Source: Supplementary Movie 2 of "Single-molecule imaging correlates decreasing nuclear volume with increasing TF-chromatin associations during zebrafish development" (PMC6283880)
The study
The authors use reflected light-sheet microscopy to follow two transcription factors, TBP and Sox19b, in nuclei of living zebrafish embryos between the 64-cell and oblong stages, and study their binding to chromatin.

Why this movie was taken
It is an example of the raw imaging for TBP at the oblong stage, at the periphery of the embryo. One-cell embryos were injected with mRNA for zebrafish TBP fused to mEos2, with eGFP-Lap2β mRNA as a nuclear envelope marker. mEos2 is photoswitched with 405 nm light and excited at 561 nm in a light sheet about 3 µm thick. The single grey panel shows mEos2 fluorescence. Drawn white lines mark the nucleus outline (closed) and the animal cap surface (open curve). Integration time 50 ms, stated rate 20 frames per second; the 101 frames span about 5 s if that is the acquisition rate. No clock is printed. Scale bar 10 µm.

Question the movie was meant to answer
What mEos2-TBP signal can be detected in a nucleus at this stage, where is it, and how does it change over time?

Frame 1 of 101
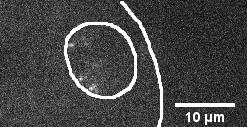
This nucleus, about 12 µm across, belongs to a blastoderm cell lying just beneath the animal cap surface of an oblong-stage embryo. In zebrafish, the major wave of zygotic genome activation has begun by this stage, and short cell cycles give way to longer interphases. TBP helps start that transcription: as part of TFIID and related complexes, it binds core promoters, bends the DNA and helps recruit RNA polymerase. Nuclear TBP molecules alternate between searching by diffusion and staying on chromatin. A freely diffusing molecule usually travels far enough in 50 ms to smear its light, while one held on chromatin builds up a compact spot. How long a spot persists therefore probes binding, although bleaching, blinking or leaving the light sheet can also end it.

At the start, a few mEos2-TBP molecules appear to be nearly immobile: about three spots or small clusters stand out along the nuclear margin facing away from the embryo surface, and the cytoplasm has no comparable spots. They are probably chromatin-bound, but one frame cannot prove it. Faint haze inside the nucleus may come from moving or out-of-focus molecules. Because only photoswitched molecules within the sheet are seen, the dark remainder is not necessarily free of TBP.

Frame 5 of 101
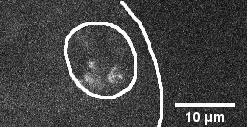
Most of the TBP detected here is on the move, apparently searching the nucleus, while one molecule or small group stays put. The upper spot against the inner nuclear margin holds nearly the same position through frames 1 to 4, about 150 to 200 ms, then is gone by frame 5. That is what chromatin binding should look like, although its loss could mean unbinding, bleaching, blinking or leaving the sheet.

The two lower spots are still near their starting places at frame 2, so they may be held briefly, but from then on the lower signal reshuffles almost every frame: a faint trail about 4 µm long at frame 3, and broad patches 1 to 2.5 µm wide by frames 4 and 5. Molecules diffusing at a few µm²/s would smear this much within one exposure, though defocus or several overlapping molecules could contribute. Only the upper spot clearly persists. Outside the nucleus, signal appears only briefly, as a hazy patch and a single spot, so detected TBP remains mostly nuclear.

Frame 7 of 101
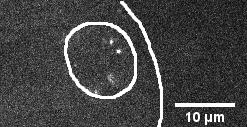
TBP molecules now show up as two sharply confined spots in a part of the nucleus that was nearly dark, in the half facing the embryo surface. The pair, about 2 µm apart, brightens within one 50 ms exposure, and the one closer to the surface may already be faintly present at the same position in frame 6. Such compact light means little movement during the exposure, as expected on chromatin, but lasting binding needs later frames. Their sudden arrival could reflect capture from diffusion, entry into the sheet, or mEos2 recovering from a dark state.

The two patches on the inner side fade to faint haze by frame 6, fitting mobile or briefly fluorescent molecules. The third stays within about half a micrometre through frame 7 while shrinking and dimming, so my earlier reading of fast diffusion was too confident: slow or bound molecules out of focus could also produce it. A compact spot stands at its surface-facing edge at both frames 5 and 6, within about 0.2 µm, and is dark at 7.

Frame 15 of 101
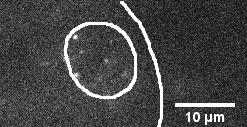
TBP is now showing behaviours of clearly different durations in the same nucleus. One of the two new molecules in the half facing the embryo surface stays at the same place, within about 0.2 µm, from frame 7 to frame 13, some 300 to 350 ms. Free diffusion would carry it several times farther, so it is most likely held on chromatin. Its partner is gone by frame 8. The longer-lived spot is missing at frame 14, and a faint trace at its position in frame 15 hints at blinking; mEos2 is known to go dark for about 50 to 150 ms at a time [PMC3144238].

Deeper in this half, signal returns at frame 8 within about 0.3 µm of the compact spot of frames 5 and 6, is bright from 9 to 11, then weakens and spreads by 15, fitting a bound or slow molecule, perhaps moving out of focus. A dimmer TBP in the lower centre also holds its place in every frame from 9 to 15. A hazy central patch dims at 12, brightens at 13, and a compact spot stands there at 15 after a dark frame, so slow or defocused TBP fits better than fast diffusion. Two spots near the nuclear edge last only about two exposures, at 11 and 12.

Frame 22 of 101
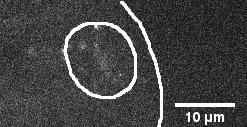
TBP again splits into a long-lived molecule at the nuclear edge and short-lived signals elsewhere. The upper spot on the inner margin, facing away from the embryo surface, stays within about 0.4 µm from frame 15 to 20 (250 to 300 ms), but dims and blurs at 17, is dark at 18, returns at 19 and is gone by 21. That fits chromatin binding with blinking or brief defocus, though a second molecule at the same site is possible. The lower margin spot holds its site within about 0.1 µm from frame 14 to 16, consistent with brief binding, and is then lost.

At frame 16 several TBP molecules light up together in the central and surface-facing nucleus. Most vanish within one exposure, as expected for moving or briefly fluorescent molecules, but one in the lower centre stays near its place through 17 and is only a faint haze at 18. A spot at the upper nuclear edge appears at frame 19, is missing at 20 and 21, and returns at 22, suggesting blinking or rebinding.

A hazy spot just outside the drawn outline also lasts through frames 19 and 20, so brief persistence alone does not prove chromatin binding.

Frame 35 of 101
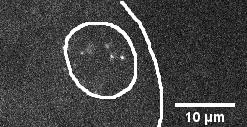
TBP gives its clearest sign of binding so far in the half of the nucleus facing the embryo surface, where two compact molecules about 1.8 µm apart keep their positions, within about 0.2 µm, in every frame to 35: the inner one since frame 31, the outer one since 32. Independent diffusion would hardly preserve both positions over 150 to 250 ms, so chromatin most likely holds them, though the frames cannot show whether the sites are promoters.

Deeper down, a fainter TBP signal stays near one place from about frame 24 to 34, roughly 500 ms, wandering by 0.2 to 0.3 µm, and is lost by 35; slow, bound or successive molecules would all fit. A close bright pair, 0.8 µm apart, also lasts: both members hold their sites within about 0.1 µm from frame 26 to 28 and go dark together at 29, before one site lights again at 30. A patch about 2 µm wide at 24 is only dim haze by 25, fitting mobile or defocused molecules. More signals light up around frames 27 to 33, probably reflecting chance photoswitching or entry into the sheet rather than more TBP.

A compact cytoplasmic spot at frame 24 again warns that sharpness alone does not prove chromatin binding.

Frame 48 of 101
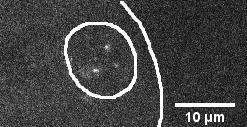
TBP gives its longest stretch of apparent binding so far, while neighbouring molecules come and go. In the upper central nucleus, signal returns within about 0.2 µm of one site from frame 35 to 48, roughly 650 ms, although it nearly vanishes at frames 39 and 40 and is dark at 45. A single chromatin-bound molecule that blinks or drifts in focus would look like this, but so would successive TBP molecules visiting the same site. The pair near the embryo surface strengthens the earlier binding interpretation: both hold position through frame 39, 350 to 450 ms after they appeared. The outer one is lost at 40 while the inner one stays sharp, then dims at 41, so their signals end independently.

Elsewhere, a burst around the pair at frame 37 and a haze several micrometres wide near the inner margin at frame 46 do not last, fitting mobile or defocused TBP. A bright compact spot in the lower centre appears at frame 47 and keeps its site at 48; the patch seen nearby at frames 43 and 44 lay about 1 µm away, so a link between them is uncertain.

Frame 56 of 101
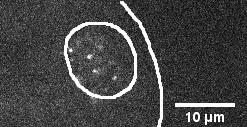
Two TBP molecules now appear to be held on chromatin side by side. The compact lower-central molecule that appeared at frame 47 stays within about 0.2 µm through frame 56, roughly 450 to 500 ms. A second, about 2.4 µm away toward the upper inner margin, is absent at frame 49, bright at 50, and then equally steady to 56. Diffusing molecules would not keep both positions, so binding is the likeliest reading, though the target sites are unknown. The first dims and spreads at frame 55 while the second stays sharp, so a whole-nucleus focus shift is unlikely; blinking or local motion of chromatin or TBP fits better.

The upper central site lights up again at frames 51 and 53, and faintly at 50, but not at 49 or 52, extending its recurrence to about 900 ms and favouring blinking or repeated visits. The faint signals at 55 and 56 lie about 1 µm away, so they are probably other molecules.

Near the inner margin, TBP signals differ in position at frames 52, 53 and 55, although the one at 53 keeps its place at 54, so searching and separate molecules both remain possible. The sharp marginal spot at 56 is too new to call bound.

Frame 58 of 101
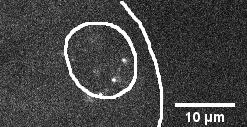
The side-by-side TBP pair breaks up, one member at a time. The molecule nearer the upper inner margin was sharp through frame 56 but is gone at 57, after roughly 300 to 350 ms. Its neighbour keeps its site at frame 57, about 500 ms after it appeared at 47, and leaves only a faint trace there at 58. Separate endings fit independent unbinding or bleaching better than a shared loss of focus, but cannot tell these two apart.

In the surface-facing half, one TBP molecule stays compact from frame 56 to 58, and another appears at 57 and remains at 58. Both shift about 0.4 to 0.5 µm in a similar direction at 58, while the fainter inner signals hardly move. They may ride on locally moving chromatin, but slow diffusion or replacement by other molecules is possible, so binding is less certain here.

The sharp marginal spot at 56 vanishes by 57, giving no evidence of lasting binding. A dimmer signal about 1.6 µm along that margin persists to 58.

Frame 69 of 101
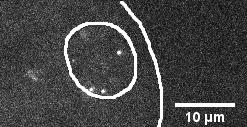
TBP's apparent binding shifts to the lower nuclear margin, where one compact molecule appears at frame 66 and a second, about 2 µm away, at 67; both keep their sites within about 0.1 µm to 69. Chromatin near the nuclear edge probably holds them, though 100 to 200 ms is still short. A hazy marginal signal at frame 60 lay about 0.3 µm from the first site, but a dark gap from 61 to 65 leaves a new arrival or a blinking molecule possible.

In the surface-facing half, TBP lights up at frame 61, makes a streak just over 1 µm long at 62, and is compact at 63. The streak joins the other two positions, so a moving molecule was probably caught briefly, although neighbours taking turns would look similar; by 64 the site is dark.

Faint TBP signal returns at 63 and 67 to the lower-central site held from frames 47 to 58, suggesting blinking or repeat visits. The dim inner-margin signal of frame 58 also recurs. A compact spot on the cytoplasmic edge of the drawn outline holds its place from 60 to 65, about 250 to 300 ms, so lasting immobility is not confined to the nuclear interior. A surface-facing spot is bright at 68 and 69.

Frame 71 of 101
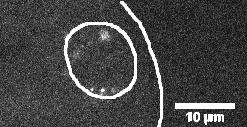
TBP at the lower nuclear margin strengthens its case for binding: both molecules keep their sites within about 0.2 µm to frame 71, one since 66 and the other since 67, about 200 to 300 ms, as expected if chromatin holds them. The one closer to the inner side shrinks and dims at 71 while its neighbour stays bright, so their fluorescence varies independently. A faint third signal about 1.8 µm farther along the margin is too new to interpret.

The bright molecule in the surface-facing half holds its position within about 0.1 µm from 68 to 70, then is dark at 71. It was nearly immobile for about 100 to 150 ms, consistent with brief binding, but bleaching or blinking could also have ended its signal. A companion about 1.6 µm deeper is lit at 70 at exactly the place it had at 68, with a dark frame between, which favours one held molecule that blinks.

At 71, TBP makes a patch nearly 2 µm wide in the upper nucleus and a fainter haze near the inner margin. Both are probably mobile or defocused molecules; a weak haze near the inner margin at 70 lies about 0.7 µm away, so continuity is uncertain.

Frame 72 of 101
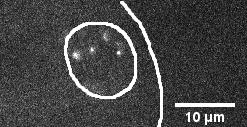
TBP's apparent binding at the lower nuclear margin ends here: both molecules held there since frames 66 and 67, and the faint third one, are lost by frame 72, leaving only weak haze nearby. Three independent unbinding or bleaching events within one exposure would be a coincidence, so a local focus change is possible. Signals elsewhere stay in place from frame 71, so nothing points to a long gap in the recording.

The surface-facing molecule of frames 68 to 70 is back within about 0.1 µm of its site after one dark frame. A chromatin-held TBP that blinked explains this most simply, because a new molecule would have to land on the same spot.

Near the inner margin, the haze from frame 71 becomes much brighter and tighter within about 0.2 µm. It may be a TBP molecule slowing or coming into focus, so my earlier "mobile" reading is less secure than "defocused". The upper patch dims and breaks up with little displacement, which also argues against fast diffusion if it is the same molecule.

One compact TBP spot is new, about 2.8 µm inward from the marginal signal, and cannot yet be called bound.

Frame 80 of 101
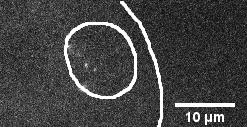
TBP keeps returning to particular places in the nucleus while most other signals last only one or two exposures. The lower-central site that held a molecule from frames 47 to 58 shows signal at 73 and then in every frame from 77 to 80, within about 0.4 µm. It is dark from 74 to 76, so a blinking bound molecule or successive visitors both fit. The brighter spot beside it at 80, about 1.6 µm away, is new.

The surface-facing molecule dims at 73, and a bright spot reappears within about 0.2 µm at 77, some 450 ms after it was first lit at 68. This strengthens the case for a chromatin-held molecule that blinks, although a second TBP visiting that site is possible. The compact spot at 76, almost 3 µm away, is probably a different molecule. The faint third signal at the lower margin also returns, at 73 and 74.

The two signals toward the inner margin both shift about 0.4 µm by 73 and are lost by 74, leaving binding unproven. Hazy patches at 76 change or fade by 77, fitting mobile or defocused TBP. On the drawn outline at the lower inner edge, a spot recurs in place from 77 to 80, and a cytoplasmic patch at 79 is gone by 80.

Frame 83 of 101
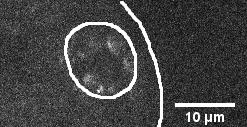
TBP's recurring lower-central site now gives continuous evidence of binding: signal lit since frame 77 stays within about 0.4 µm in every frame to 82, within 0.1 µm over the last four, and brightens at 82, roughly 250 to 300 ms in all. Chromatin most likely holds it. By 83 it is dark while other signals remain bright, so unbinding, bleaching or blinking fits better than a whole-nucleus focus loss. Its neighbour at frame 80 fades at the same position in 81 and is gone by 82. A dim spot by the inner margin, seen repeatedly since frame 56, also recurs at its place at 81 and 82.

Elsewhere, more TBP molecules light up, mostly as broad, unstable signals. A bright molecule in the upper surface-facing half at 82 gives way to an elongated patch about 2 µm long, its peak shifted about 0.7 µm; this fits mobile TBP or overlapping molecules. New hazes near the inner and surface-facing edges at 83 probably reflect moving or defocused molecules. At the lower margin, TBP remains near the site first lit at 82, but a brighter spot appears about 0.7 µm away, so movement and a second arrival cannot be separated.

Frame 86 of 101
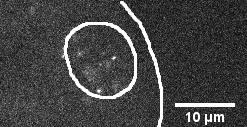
TBP's binding at the lower nuclear margin is now easier to follow: the brighter molecule first seen at frame 83 keeps its site within about 0.1 µm through frame 86, roughly 150 to 200 ms, so chromatin most likely holds it. The neighbour about 0.6 µm away weakens at 84 and is gone by 85. Since both were visible together at 83 and 84, the brighter one is probably a second arrival rather than the first molecule displaced.

The haze by the surface-facing edge stays put from 83 to 84 and leaves a faint trace at 85. I was too quick to group it with moving TBP; a slow or bound molecule out of focus fits better. The other patches in the upper nucleus rearrange at 84, one of them returning to within about 0.3 µm of the bright molecule of 82, and are lost by 85; mobile, overlapping or briefly fluorescent TBP would all fit.

At 86 a compact molecule lights up in the surface-facing half, too new to call bound. The spot toward the inner margin lies about 0.6 µm from the haze of 83, so blinking or a new visitor is possible. A cytoplasmic patch below the nucleus is bright only at 85.

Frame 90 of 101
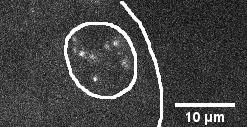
TBP gives two of its steadier binding signals, and the loss of one separates them. The molecule at the lower nuclear margin keeps its site within about 0.1 µm through frame 89, roughly 300 to 350 ms since frame 83, then is dark at 90. A second TBP, about 2.1 µm deeper in the nucleus, appears at 87 and is equally steady to 90. Chromatin probably holds both, and because the second stays sharp, unbinding, bleaching or blinking explains the loss better than a whole-nucleus focus shift.

The surface-facing molecule too new to judge at 86 stays within about 0.3 µm to 88 and is gone by 89, suggesting brief binding; a companion 1 µm away lasts only for 87.

By 90, broader TBP signals fill the upper nucleus. One returns to its frame 88 site after a dark frame 89, so slow, defocused or blinking molecules may contribute. The compact central spot at 89 does not persist.

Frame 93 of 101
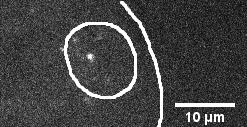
TBP's deeper binding signal lasts to frame 92, then is nearly dark at 93. This molecule has kept its site within about 0.2 µm since frame 87, roughly 250 to 300 ms, so chromatin most likely held it. Unbinding, bleaching or blinking could have ended the signal.

Most of the broad upper TBP signals are lost within one exposure, as expected for mobile or briefly fluorescent molecules. The dimmer one in the upper surface-facing half, however, keeps its position at 91, within about 0.1 µm of the upper central site lit in frames 35 to 53. A faint signal near the upper inner margin also returns at 93 to its frame 90 site, suggesting blinking or a repeat visit.

Another TBP appears faintly in the inner half at 92 and brightens at the same site by 93, perhaps coming into focus or settling on chromatin. It lies within about 0.2 µm of the site held from frames 50 to 56, so the same chromatin may be reused, though chance overlap remains possible. A patch lay about 0.5 µm away at 90. The sharp surface-facing spot at 91 is gone by 92. Spots just outside the inner nuclear edge at 91 and 93 lie almost 4 µm apart, so they are probably different cytoplasmic molecules.

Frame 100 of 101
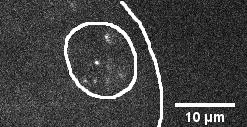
TBP gives another well-supported binding signal, then the fluorescence passes to other sites. The inner-half molecule from frame 92 keeps its position within about 0.3 µm through frame 97, roughly 250 to 300 ms; it had brightened at 93, is sharper by 95, goes dark at 96 and returns to the same site at 97. This favours a molecule settling on chromatin or coming into focus, then blinking once, and chromatin most likely holds it. By 98 it is gone. Compact spots at 98 and 99 lie about 1.6 µm away on different sides, so they are probably other TBP molecules, although a released one relocating cannot be excluded. The spot at 99 stays within about 0.1 µm at 100, consistent with binding but still brief.

At the lower margin, a TBP spot holds from 98 to 99 while dimming, then is lost. Haze in the lower surface-facing half recurs near one place, most clearly from 98 to 100, fitting slow or defocused TBP. The two extra spots at 95 both stay on their sites at 96, one bright and one fading, and are gone by 97, fitting contacts of 50 to 100 ms or blinking. A bright companion at 97 lasts one exposure.

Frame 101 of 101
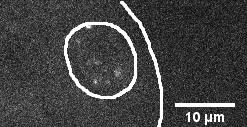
TBP ends the recording as it began, with signals at some sites lasting while others turn over within one exposure. The molecule that held its place at frames 99 and 100 drops to a faint trace within about 0.1 µm of the same site, so it may be moving out of focus or have blinked, bleached or unbound partway through the exposure. A lower-central TBP keeps its position within about 0.1 to 0.2 µm and brightens, consistent with binding but over only two frames. The upper surface-facing signal and the lower marginal one are lost. In the lower surface-facing half the recurring haze remains faint, while a brighter one nearer the surface lies about 0.8 µm from the haze of frame 100, fitting moving or defocused TBP.

A bright TBP spot is new at the upper nuclear edge, but it overlaps the drawn outline, so its side of the envelope is uncertain.

Overall, detected TBP is mostly nuclear, combining brief signals with apparent chromatin binding lasting hundreds of milliseconds. True residence times cannot be read directly, because bleaching, blinking and focus also end signals; in mouse embryonic stem cells, specific TBP binding averages about 88 s [PMC6037474].

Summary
TBP searches the nucleus by diffusion and pauses on chromatin; at promoters it helps assemble the transcription machinery. Only the few photoswitched, fluorescent mEos2-TBP molecules within the light sheet are seen here. Over about 5 s (at 20 frames per second), about three quarters of the clear signals lasted one or two exposures, many of them hazy, fitting mobile, defocused or briefly fluorescent molecules. Others kept nearly fixed positions, as expected on chromatin: one near the surface-facing side at 0.3–0.6 s (frames 7–13), a pair there at 1.55–1.9 s (32–39), a lower-central molecule at 2.3–2.85 s (47–58), lower marginal molecules at 3.25–3.5 s (66–71) and 4.1–4.4 s (83–89), and an inner-half molecule at 4.55–4.8 s (92–97, dark at 96). Neighbours often vanished separately, so whole-nucleus focus loss cannot explain every ending. The active sites changed, without a lasting trend in the number of signals per frame.

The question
The movie answers this partly. It clearly shows sparse mEos2-TBP signals, roughly 50 to 100 times denser per area inside the nucleus than in the nearby cytoplasm, both near its margin and in its interior (frames 1, 35, 69, 86). Their turnover is also clear: many hazy signals change within one or two exposures, while compact ones hold position for about 150–600 ms (7–13, 32–39, 47–58, 83–89), consistent with chromatin binding. It does not show that these sites are promoters, and it does not give true residence times or a bound fraction, because bleaching, blinking and focus also end signals. In mouse embryonic stem cells, specific TBP binding averages about 88 s [PMC6037474], so many losses here may reflect the fluorophore, the sheet or non-specific contacts. One nucleus over 5 s cannot show how TBP binding changes through development.

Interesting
1. TBP signal recurs at the same sites after dark gaps: an upper central site (frames 35–53, lit again at 60 and 90–91) and a lower-central site over about 1.75 s (47–58, 63, 67, 73, 77–82). mEos2 dark times of 50–150 ms [PMC3144238] can explain one-frame gaps; longer gaps need longer dark states, repeated visits or chance. Recurrence is fairly certain at the lower-central site, since few other places in the nucleus are lit as often; its cause is not. Measure blinking in fixed nuclei, then repeat with a HaloTag dye and labelled chromatin loci.

2. A dim spot just inside the inner nuclear margin recurs for about 2 s (about frames 46–88), longer than any bright one. It may be TBP held on peripheral chromatin out of focus, or a stable non-TBP emitter; confidence is low. A general preference for the margin is not supported: about 22% of signals lie in the outer micrometre, which makes up 29% of the nuclear area. Map tracks from many nuclei against DNA density, the envelope and active RNA polymerase II, and compare DNA-binding-deficient TBP.

3. Compact or hazy signals appear outside the nucleus or on its outline (24, 69, 91, 93), and one on the cytoplasmic edge of the outline stays fixed for 250–300 ms (60–65). They may be TBP not yet imported, TBP held at the envelope, or autofluorescence; the signals are real, their identity is unsure. Compare uninjected embryos, embryos without 405 nm light, and embryos expressing mEos2 alone, then track any TBP-specific signals at the envelope.

